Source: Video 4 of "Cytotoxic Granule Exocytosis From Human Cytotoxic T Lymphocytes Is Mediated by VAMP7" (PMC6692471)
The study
Cytotoxic T lymphocytes kill target cells by releasing the contents of cytotoxic granules at the contact site, the immunological synapse. The authors use primary CD8+ T cells from human blood and ask which vesicle SNARE proteins, if any of those tested, are needed for granules to fuse with the plasma membrane.

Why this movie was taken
It tests one candidate vesicle SNARE, VAMP7, by siRNA. Bead-stimulated T cells were co-transfected with granzyme B-mCherry, which labels cytotoxic granules (shown in white on black), and an siRNA. Three panels, left to right: ns siRNA (control), VAMP7 siRNA #1, VAMP7 siRNA #2. Cells sit on anti-CD3-coated glass, which stands in for a target cell, and are imaged by TIRF microscopy, which shows only the region next to the glass. The authors score fusion as a sudden drop in a granule's fluorescence within 300 ms. Usual acquisition was 10 Hz at room temperature; the printed clock runs from 0.00 to 50.10 s. The legend gives a 5 µm scale bar.

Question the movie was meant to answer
How do the labelled granules behave at the contact site over time, and does this differ between control and VAMP7 siRNA cells?

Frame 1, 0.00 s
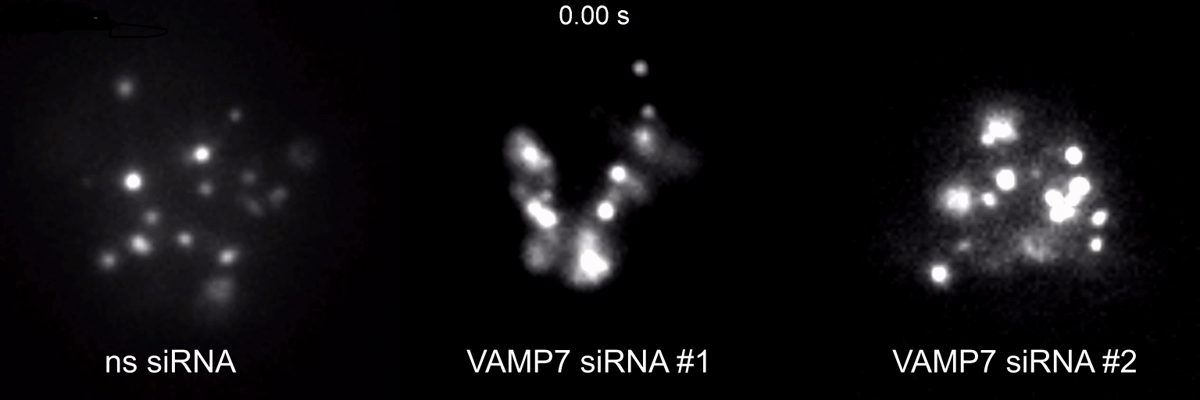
These CD8+ T cells have recognised anti-CD3 on the glass as if it were a target cell, and each has already brought cytotoxic granules to the contact. Granzyme B-mCherry fills the granule lumen, so each spot is a granule, or a tight group, within roughly 100-200 nm of the plasma membrane. In T cells generally, TCR signalling and calcium entry drive granules along microtubules to the synapse, where they tether, dock and are primed. A vesicle SNARE on the granule then zippers with syntaxin and SNAP partners on the plasma membrane, opening a pore that releases granzyme and perforin. The experiment asks whether VAMP7 is that vesicle SNARE: if it were essential, depleted cells should hold docked granules that rarely vanish abruptly.

At this moment the control cell has over a dozen mostly separate granules across its contact. The siRNA #1 cell has its granules crowded along two arms that meet, and the siRNA #2 cell has single granules plus clusters. Granules therefore reach the membrane zone in both VAMP7 siRNA cells, though residual VAMP7 cannot be judged here. Blurred patches are probably granules lying deeper or packed together. Brightness differences may reflect expression or display scaling, and one frame cannot show fusion competence.

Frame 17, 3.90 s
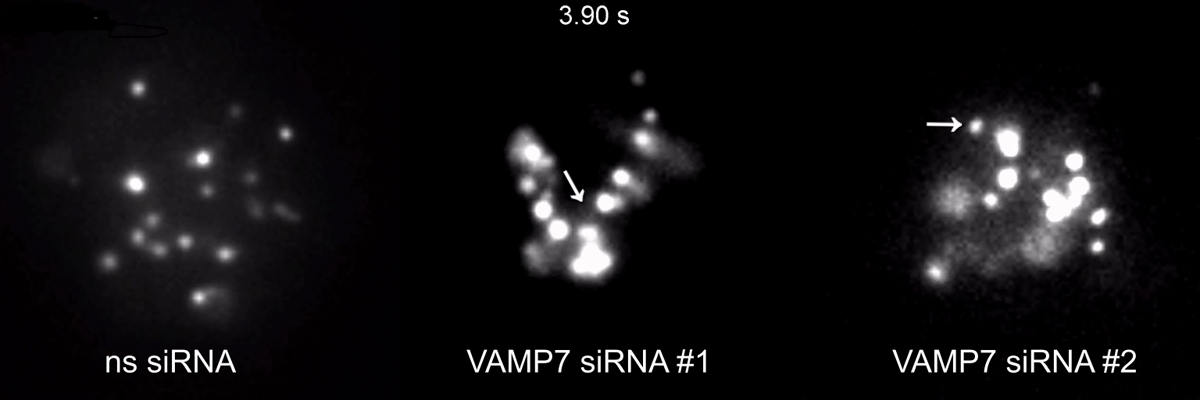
Granules in all three cells are still moving and settling at the membrane, and none has clearly vanished abruptly. In the control, two blurred granules sharpen into compact spots near the contact edge, one by about 1.2 s and the other by about 2.7 s, as expected if they approach the plasma membrane. A nearby pair also separates.

VAMP7 siRNA cells show similar mobility. In the siRNA #1 cell, packed granules along one arm resolve into individual spots. In the siRNA #2 cell, a small granule leaves a cluster by 1.2 s and then stays nearly still, probably tethered or docked; the authors' arrow now marks it, still full of granzyme B-mCherry. A neighbouring granule dims early into a broad haze that persists for seconds, which fits retreat from the membrane better than release, since freed cargo should disperse quickly.

Motor transport or cortical actin movement could drive these shifts. So approach to the membrane continues after VAMP7 siRNA, but fusion remains untested; the arrows probably flag granules to watch.

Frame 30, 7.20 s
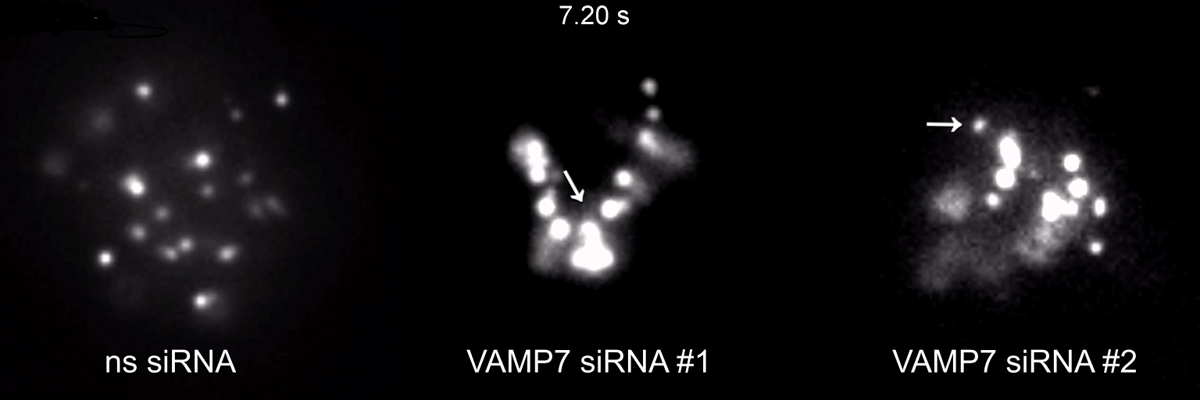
The T cells are still delivering granules to the membrane, and neither arrowed region in the VAMP7 siRNA cells shows an abrupt loss of granzyme B-mCherry. In the control, a granule near the contact edge glides several of its own widths in a steady direction. This looks more like motor-driven transport than jitter. Another control granule brightens and sharpens by about 4.9 s, and a faint, deeper one begins to enter the illuminated zone.

VAMP7 siRNA cells do the same. In the siRNA #1 cell, a dim granule on one arm becomes compact and bright within about a second, then closes on its neighbours. A granule next to the main cluster also sharpens beneath the arrow.

In the siRNA #2 cell, an unmarked edge granule turns to haze between 4.4 and 4.9 s. The sampling leaves fusion possible, but the lingering, fluctuating haze better fits retreat from the membrane. The arrowed granule stays filled and nearly still, so it is probably still tethered or docked.

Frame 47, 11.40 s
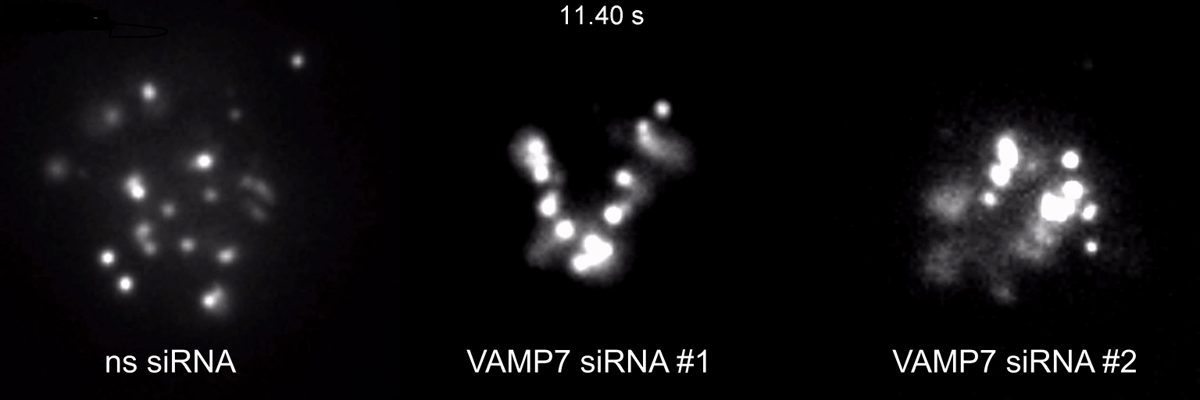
T cells treated with VAMP7 siRNA can still release granules. In the siRNA #1 cell, the arrowed granule beside the main cluster vanishes between 7.20 and 7.40 s while the arms and base of the contact briefly brighten, then fall back by 7.70 s. The cluster gains nothing lasting, so the granule has not simply slipped into it; a fusion pore has probably opened and spilled granzyme B-mCherry under the cell. In the siRNA #2 cell, the arrowed granule, small and nearly still for about eight seconds, is full at 9.70 s and gone at 9.90 s, with a weaker, brief brightening around it.

Both losses happen within 0.2-0.3 s, fast enough for the authors' 300 ms criterion, and neither granule returns. The earlier granules that faded into lasting haze behaved differently, as retreating granules would.

The control cell shows delivery but no fusion yet: the deep, blurred granule near the edge is a sharp, bright spot by 9.40 s and stays, while the edge granule keeps travelling outward.

These fusions may depend on VAMP7 that survived the siRNA or on another vesicle SNARE. Single events cannot compare rates.

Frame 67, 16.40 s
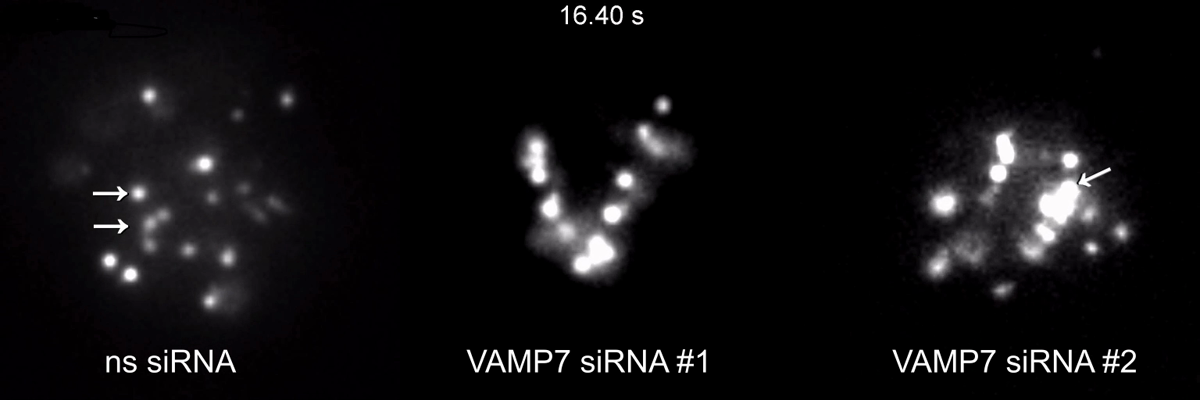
Granules keep shuttling to and from the membrane in all three cells, and the control now gives its first probable release. Beside the upper control arrow, one partner of a close pair is lost between 14.20 and 14.40 s, leaving a single compact spot. The cell's contact brightens faintly as it goes, which fits spilled granzyme B-mCherry better than overlap of the two granules or retreat. The lower arrowed control granule stays filled. The edge granule noted as travelling outward has now turned back toward the cell centre, as expected if motors or cortical flow carry an untethered granule.

The siRNA #1 cell dims an unmarked granule near its base over about 0.7 s from 14.20 s, but it passes through lingering haze and no wider brightening follows, so retreat is more likely than fusion.

In the siRNA #2 cell, two hazy granules sharpen and brighten by about 15.7 s, so approach to the membrane continues. A small granule fades over seconds, too slowly for typical fusion. The arrowed granule remains full, pressed against the main cluster.

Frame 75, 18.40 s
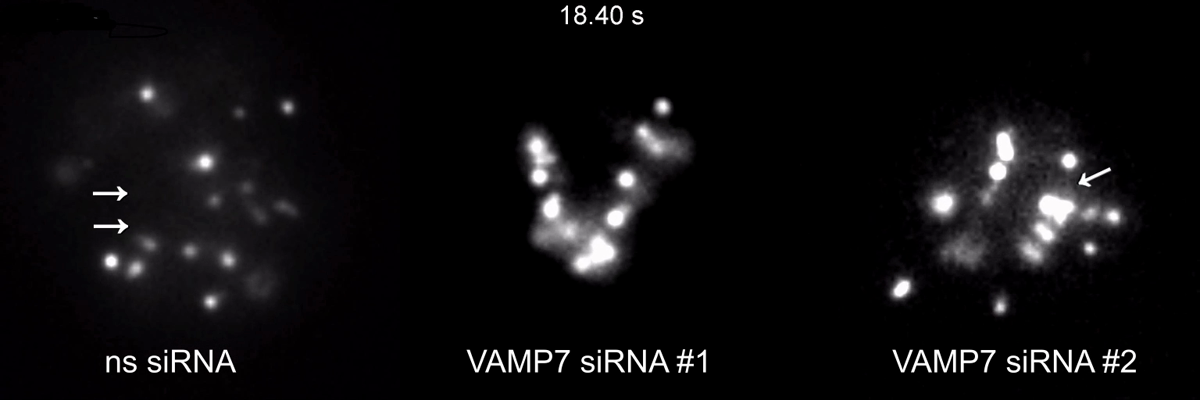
Control and VAMP7 siRNA #2 cells now both release granules, with the clearest evidence of fusion so far. In the control, the upper arrowed granule is full at 16.90 s and gone by 17.20 s. Beside the lower arrow, a granule and its close neighbour both vanish between 17.20 and 17.40 s, while a third member of that chain stays. All three losses meet the authors' 300 ms criterion, and the contact brightens diffusely as they occur, so three neighbouring granules probably fused within half a second.

In the siRNA #2 cell, the arrowed granule beside the main cluster disappears between 16.90 and 17.20 s. At 17.20 s a haze centred on its site spreads across the whole contact, weakens at 17.40 s and is gone by 17.70 s, as expected if granzyme B-mCherry escapes through a fusion pore and diffuses away in the cleft. In human CTLs recorded by TIRF, fusing granules leave the same brief cloud (PMC4546685). So a strong single release is still possible after VAMP7 siRNA, probably through residual VAMP7 or another vesicle SNARE; it does not show that VAMP7 is dispensable.

An unfused granule in that cell sharpens, then runs steadily outward after 17.40 s, probably motor-driven. The siRNA #1 cell's granules barely change, consistent with tethering.

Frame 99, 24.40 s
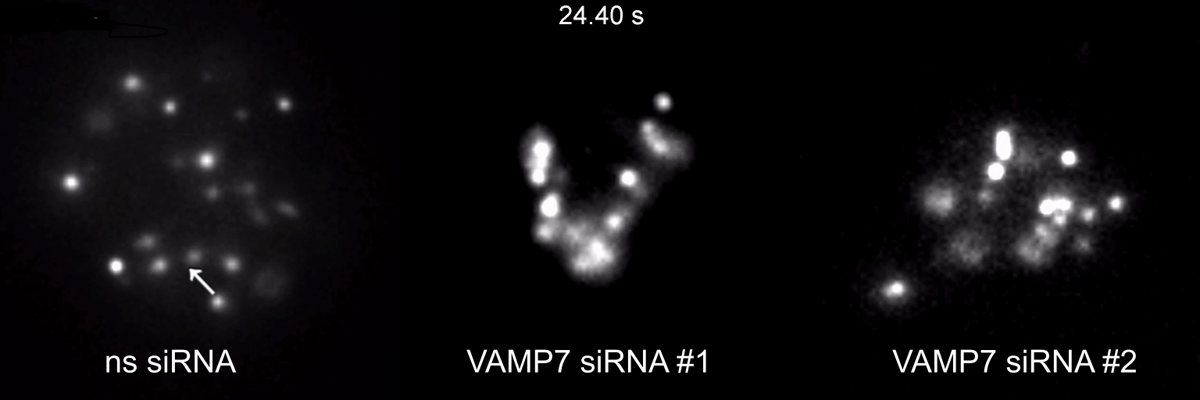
The siRNA #2 cell probably releases another granule, this one unmarked, while the control restocks its contact. Between 19.90 and 20.20 s part of the siRNA #2 main cluster vanishes in one step, and separate granules can then be made out where it was saturated. A faint haze spreads under the cell at 19.90 s, just before the loss, as in the earlier releases, so fusion fits better than granules drifting apart.

In the control, a deep, hazy granule near the edge becomes a sharp, bright spot almost at once at about 21.2 s and stays, and a second brightens near the top until it is compact by 24.40 s. The newly arrowed control granule is still filled with granzyme B-mCherry.

Other siRNA #2 granules mostly retreat. A bright granule on the side opposite the main cluster blurs over several seconds, and an isolated edge granule fades over about 0.5 s after 18.40 s. A small granule below the cluster drops to about 40% of its signal between 23.90 and 24.20 s and leaves a faint remnant; partial release or a quick step away from the glass could both explain it. In the siRNA #1 cell, granules at the base and on one arm gradually soften.

Such slow fading suggests that many granules near the membrane are only loosely tethered.

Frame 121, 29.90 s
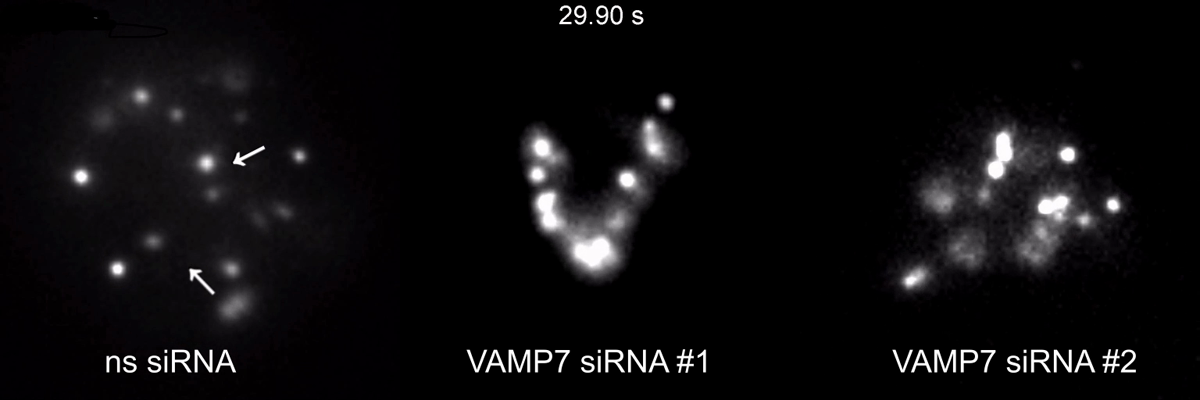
The control cell has begun a run of releases that neither VAMP7 siRNA cell matches here. A dim granule beside the central granules vanishes between 25.20 and 25.40 s. The granule at the tip of the lower arrow goes between 25.90 and 26.40 s; a neighbour is closing on it, but that neighbour gains nothing lasting, so overlap is unlikely. That neighbour, full of granzyme B-mCherry at 28.70 s, is then gone at 28.90 s as the contact brightens faintly. The last loss meets the authors' 300 ms criterion and looks like fusion with cargo dispersal; the first is equally abrupt but too dim to show a cloud. The newly arrowed central granule remains full.

Elsewhere in the control, a deep granule sharpens and travels to a neighbour by about 27.2 s, after which the pair blurs together. Another granule moves steadily along the contact edge, consistent with motor or cortical-actin transport.

VAMP7 siRNA cells show trafficking but no clear fusion. The siRNA #1 cell's basal granules gradually become more compact, probably approaching the membrane. In the siRNA #2 cell, a granule beside the upper bright group emerges from haze, peaks around 26-27 s and fades gradually: a brief visit without stable docking. The contrast is in the direction expected if VAMP7 supports fusion, though one interval in one cell per condition is weak evidence.

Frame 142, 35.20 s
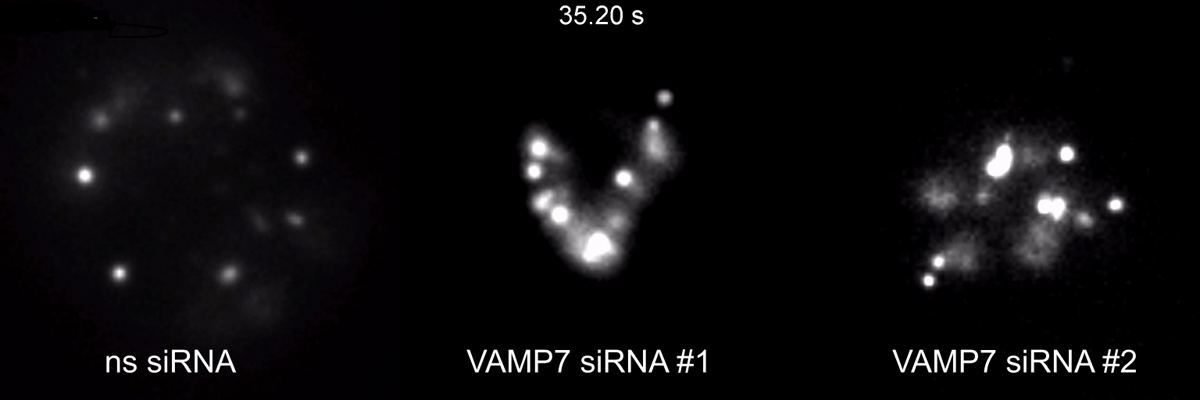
The control cell is in a burst of release. A faint granule beside the lower arrow is full at 29.90 s and gone at 30.20 s. The central arrowed granule, nearly still at the membrane since the movie began, dims sharply between 31.70 and 31.90 s while a haze spreads over the whole contact, and both are gone by about 32.4 s: the control's clearest case of a pore opening and granzyme B-mCherry dispersing. Its dimmer neighbour blurs and disappears between 32.70 and 33.20 s, which may be another fusion. Over the same half second an unmarked granule near the top of the contact instead swells into haze that outlasts it, so retreat is at least as likely there. The blurred pair near the lower edge fades over seconds, fitting retreat.

VAMP7 siRNA cells retain their granules while rearranging them. In the siRNA #1 cell, one granule separates from its neighbours and moves along an arm toward the base. In the siRNA #2 cell, a tight edge group resolves into two granules.

The control is thus releasing granules while both VAMP7 siRNA cells hold theirs near the membrane, the pattern expected if VAMP7 acts at fusion rather than arrival. One cell per condition cannot establish a rate difference.

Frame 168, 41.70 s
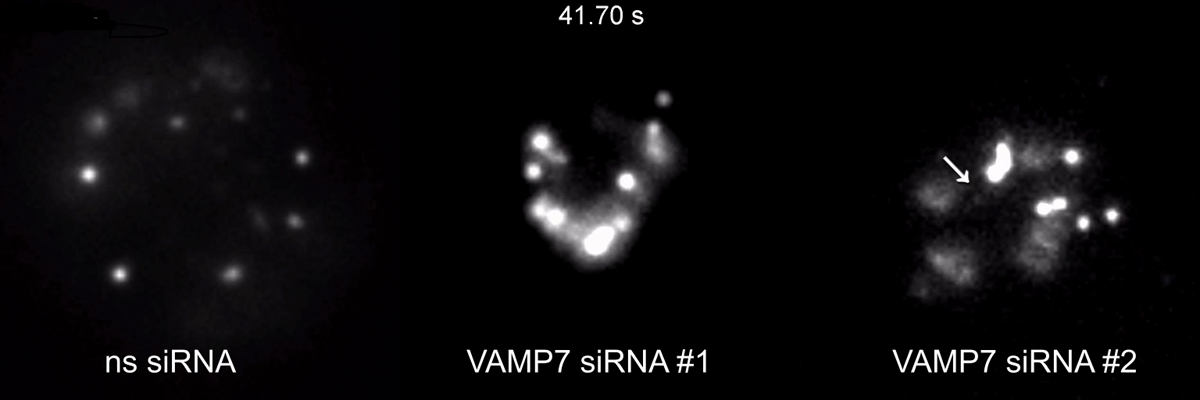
The VAMP7 siRNA #2 cell probably releases another granule while the control pauses. Its arrowed granule, small and dim below the upper bright group, holds its place and still contains granzyme B-mCherry at 40.20 s, then is almost gone at 40.40 s. The contact brightens diffusely at that moment and clears by 40.70 s, so this small granule probably fused and spilled its cargo within the authors' 300 ms criterion. It had been dim for many seconds beforehand, so it was slow to release even though it stayed near the membrane.

In the same cell, the edge pair is lost one after the other. The inner granule fades over several seconds into haze, fitting retreat. The outer one drops sharply between 41.40 and 41.70 s and leaves a faint local haze, but no wider brightening, so fusion or a quick retreat are both possible. Another granule sharpens by about 39.40 s, so delivery continues.

In the siRNA #1 cell, a granule briefly separates from the basal cluster near 37.40 s, then fades over about 2 s, more like withdrawal than fusion. Two arm granules draw together.

The control's remaining granules stay filled and nearly still, so its burst has ended. Its contact now holds far fewer granules than before the burst, which may help explain the pause.

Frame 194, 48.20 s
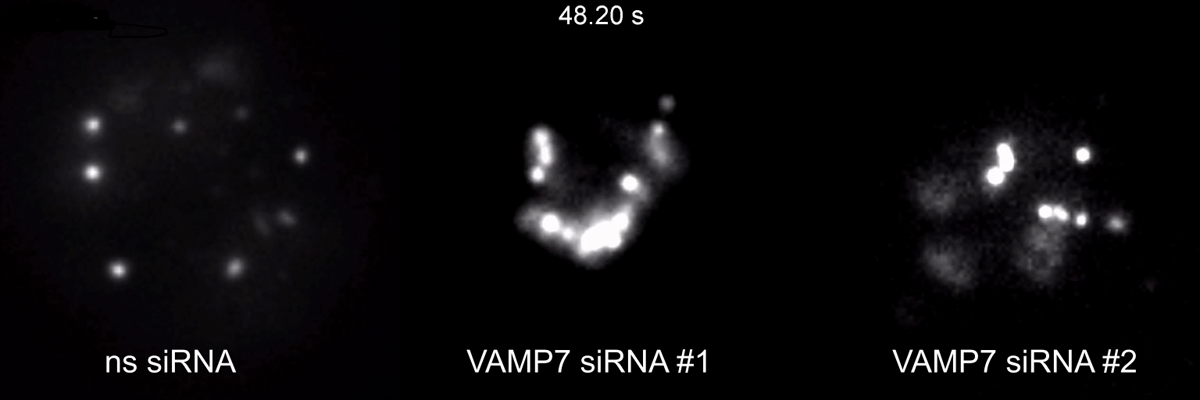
All three T cells spend this interval repositioning granules at the membrane, with no clear fusion in any of them. In the control, a hazy granule near the contact edge becomes compact and bright between about 44 and 48 s, probably by approaching the membrane, while most others stay filled and nearly still.

The siRNA #1 cell keeps its packed store. A granule beside the basal cluster brightens by 43.90 s and then merges optically with it, a hazy granule slots between two neighbours on the opposite arm, and a small granule sharpens beside the base from about 45.90 s. One basal granule fades gradually to haze, fitting retreat.

In the siRNA #2 cell, an edge granule blurs by 42.70 s, sharpens again by 43.90 s and softens later. Such reversible dimming means its cargo was not released. By contrast, the previously arrowed granule does not reappear, which supports fusion. Delivery therefore continues after VAMP7 siRNA, but with no fusion in any cell, the control included, this stretch cannot say whether VAMP7 loss slows release.

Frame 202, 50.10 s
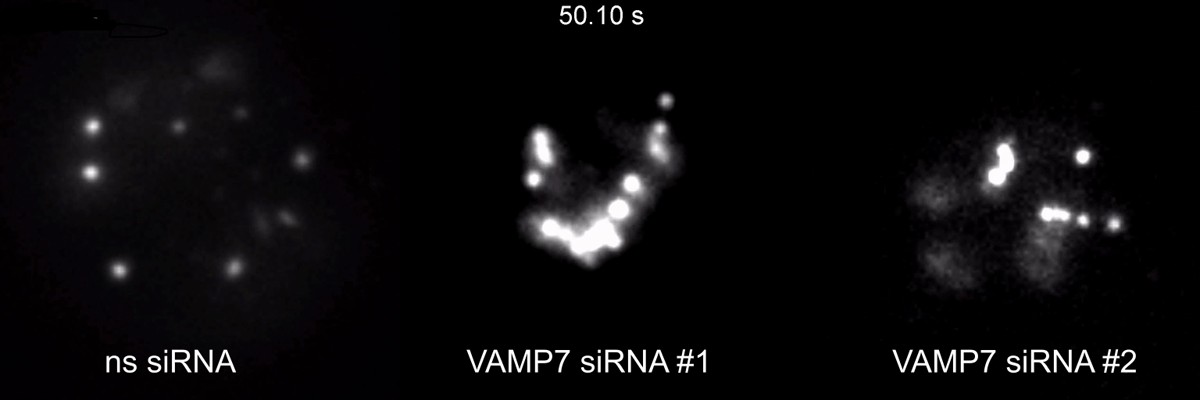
The movie ends with all three T cells still moving granules at the contact and no new fusion. In the siRNA #1 cell, a granule pulls away from the packed base toward its neighbour on one arm, mostly between 48.40 and 48.90 s, then stays put, bright and full of granzyme B-mCherry. That quick step followed by arrest suggests a short motor-driven or cortical-actin movement, then tethering. Hazy granules farther along that arm become more compact, probably as they approach the membrane. In the siRNA #2 cell, the outermost granule of the short row sharpens by 49.90 s. The control's edge granule softens from about 48.90 s but remains, so it has probably backed away slightly without releasing cargo.

Across the movie, granules reach the membrane in every cell, but abrupt losses are unequal: about ten in the control, four probable fusions in the siRNA #2 cell and one in the siRNA #1 cell. Arrival without matching release is what reduced fusion after VAMP7 depletion would look like, and a review names VAMP7 as the vesicle SNARE of human CTL granules (PMC10233144). The remaining fusions probably use residual VAMP7, though another SNARE is possible. One cell per condition cannot prove the difference.

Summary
CTLs carry granzyme in granules that must reach, tether to and fuse with the plasma membrane at the synapse; vesicle SNAREs on the granule pair with plasma-membrane SNAREs to open the pore. Here anti-CD3 replaced the target cell, and granzyme B-mCherry reported filled granules near the membrane. All three cells had granules there at 0.00 s and kept moving them. Hazy granules sharpened as they probably approached, some held nearly still, and others blurred slowly, fitting retreat.

Probable fusions were single-step losses of a filled granule, the clearest with a haze that spread under the cell and cleared within about half a second. The control lost about ten granules abruptly, at 14.20-14.40 s, 16.90-17.40 s (three), and then in a run from 25.20 to 33.20 s that included the central granule at 31.70-31.90 s. The siRNA #2 cell released four: 9.70-9.90 s, 16.90-17.20 s, 19.90-20.20 s and 40.20-40.40 s, with two further ambiguous losses near 24 and 41.5 s. The siRNA #1 cell released one, at 7.20-7.40 s. Between 11.40 and 50.10 s the control's visible granules fell from about 19 to 10, through fusion and retreat, while siRNA #1 kept most of its packed store.

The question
Granules arrive, pause, move laterally and retreat in every cell, so delivery to the contact does not visibly fail after VAMP7 siRNA. Fusion does differ in these examples: about ten abrupt losses in the control against four in siRNA #2 and one in siRNA #1. That is the direction expected if VAMP7 helps granules fuse, and it agrees with the authors' legend, which describes fusion as reduced after VAMP7 depletion, and with a review that names VAMP7 as the granule's vesicle SNARE in human CTLs (PMC10233144). Fusion is not abolished: the siRNA events at 7.20-7.40 s, 16.90-17.20 s and 40.20-40.40 s each released a cloud, as the control did at 31.90 s. Residual VAMP7 is the likeliest reason, but another vesicle SNARE is not excluded. Knockdown is not shown, saturated clusters in the siRNA cells could hide some losses, and one cell per condition cannot establish a rate.

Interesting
First, three neighbouring control granules vanished within half a second, at 16.90-17.40 s. They may share a release site or a local calcium signal; chance is also possible. Confidence is low. Nearest-neighbour timing of many fusions, with a calcium indicator and a pH-sensitive granule marker, would test this.

Second, filled granules waited for very different times: the first siRNA #2 granule held nearly still for about 8 s before its loss, the control's central granule for at least 31 s, and others stayed to the end. Elsewhere, fusing human CTL granules dwelt 28.5 s on average (PMC4546685). Priming, rather than arrival, may limit release. Confidence is moderate. Comparing dwell times after VAMP7 or Munc13-4 depletion would show whether either lengthens the wait.

Third, siRNA #1 granules stayed along two arms and a base around a granule-poor zone. When its granule fused, the released haze filled the arms and base but barely the zone between them. This hints that the membrane itself is not pressed to the glass there, although the display clips faint signal. Confidence is low, and siRNA #2 does not share the pattern. Imaging the membrane footprint with actin and microtubules in many cells would help.

